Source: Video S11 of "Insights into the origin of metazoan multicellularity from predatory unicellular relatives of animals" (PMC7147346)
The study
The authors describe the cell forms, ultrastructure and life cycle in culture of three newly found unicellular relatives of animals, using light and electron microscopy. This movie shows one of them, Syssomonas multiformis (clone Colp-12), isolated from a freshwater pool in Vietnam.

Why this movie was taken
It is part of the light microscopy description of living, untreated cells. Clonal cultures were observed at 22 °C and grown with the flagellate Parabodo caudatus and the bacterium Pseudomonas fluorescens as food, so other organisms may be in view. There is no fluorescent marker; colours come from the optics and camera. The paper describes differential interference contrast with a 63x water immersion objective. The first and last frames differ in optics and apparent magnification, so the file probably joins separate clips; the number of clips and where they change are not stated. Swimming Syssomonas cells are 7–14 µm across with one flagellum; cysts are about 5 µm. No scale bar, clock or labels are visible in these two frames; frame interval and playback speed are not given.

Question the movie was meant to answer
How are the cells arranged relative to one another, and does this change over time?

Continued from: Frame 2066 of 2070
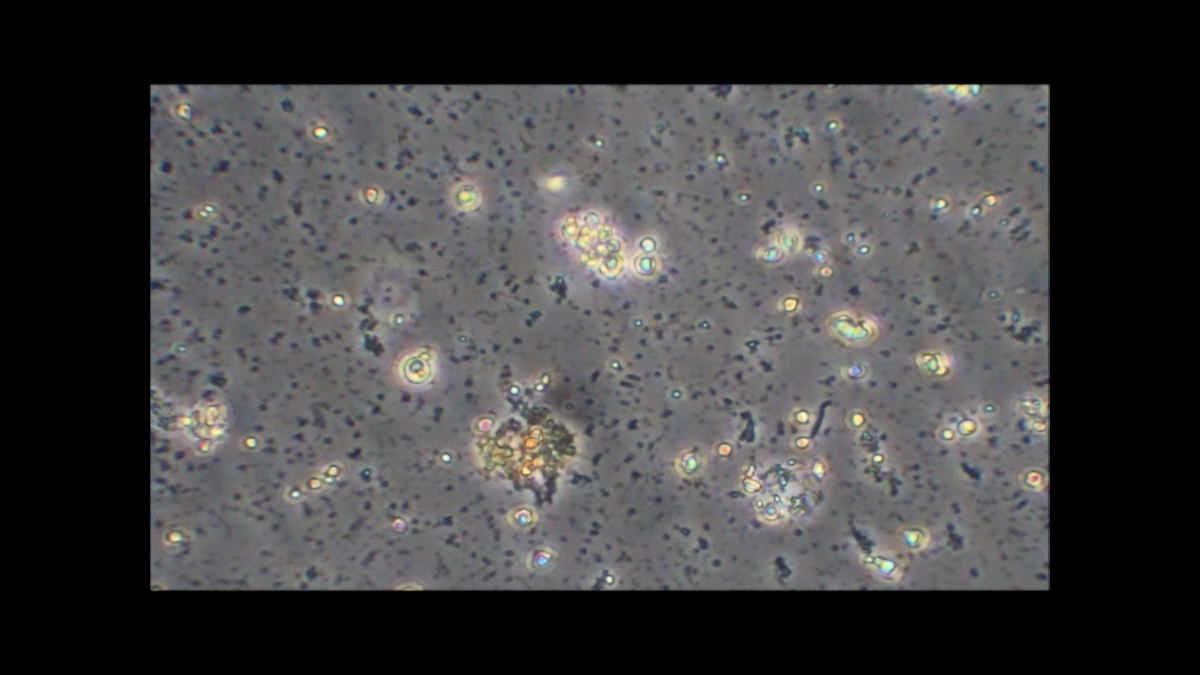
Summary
Syssomonas lives as single flagellated cells that also adhere in groups without visibly fusing here, and cells can both join and leave these groups. No clock is visible, so times are frame numbers.

In the first clip (frames 1 to about 1301), a group of three persisted but its members changed. The original row, first seen sharp near 109, gained a fourth cell beside it (321 to about 541). Its third member swam off near 729, leaving a pair, and a smaller cell had taken that place by 809. The first member moved away from about 1013 and was gone by about 1121, while a small newcomer attached to the middle cell. By 1301 the middle cell and these two probable recruits formed a compact V. The middle cell hardly moved, so it was probably tethered to the substrate. About a dozen cells were in view at 1041, and most did not stay.

The second clip (in view by frame 1306, a different field) shows single cells, pairs and a labelled aggregate of roughly a dozen cells, about 60 µm long. Its core persisted to 2066. A swimmer joined its upper edge near 1580 and stayed, and a marginal member moved clear of it between about 1993 and 2033. No division or fusion was visible.

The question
The movie answers it largely. Syssomonas cells occur singly, in pairs, in a small row or V, and in a compact aggregate whose members keep separate outlines. The arrangement does change: in the small group one cell stays while both neighbours are exchanged (compare 521, 781, 833, 1041 and 1301), and the large aggregate keeps its core but gains and loses cells at its margin (1566, 1826 and 2066).

Joining by free cells is therefore seen in the aggregate and probable in the small group. The start of either group is not shown, so incomplete separation after division remains possible for the founders. Because the clips are separate, the small group cannot be read as an early stage of the aggregate. Cells in the first clip were sometimes out of focus, so the identity of the replacements is probable rather than certain.

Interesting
1. One granular cell stays for the whole first clip, with material attached at its base, while its partners are replaced. It may be an anchor to which swimmers stick. A companion movie of the same study (Video S13) shows the same debris field and labels two touching cells there as merging, so long contact might sometimes lead to fusion; none is seen here. I am fairly sure of the turnover and unsure of the cause. Membrane and DNA stains on such anchored cells would test it.

2. The aggregate's core persists while its edge turns over, and swimmers move around it several times more than around other settled cells. Cells with more neighbours may be held more firmly, and the aggregate may attract swimmers chemically, or the same few swimmers may circle back. I am fairly sure of the turnover and the traffic but unsure of the cause. Mixing two differently labelled clones and measuring residence time against contact number would test the first; tracking swimmers near live and killed aggregates would test the second.

3. A few settled bodies, including a two-lobed one, look larger than typical cells, contain several bright inclusions and hardly change from 1566 to 2066. They could be recently fed cells, tight pairs, stalled divisions or fused cells. Confidence is low at this resolution; membrane and DNA stains with longer time-lapse would distinguish them.

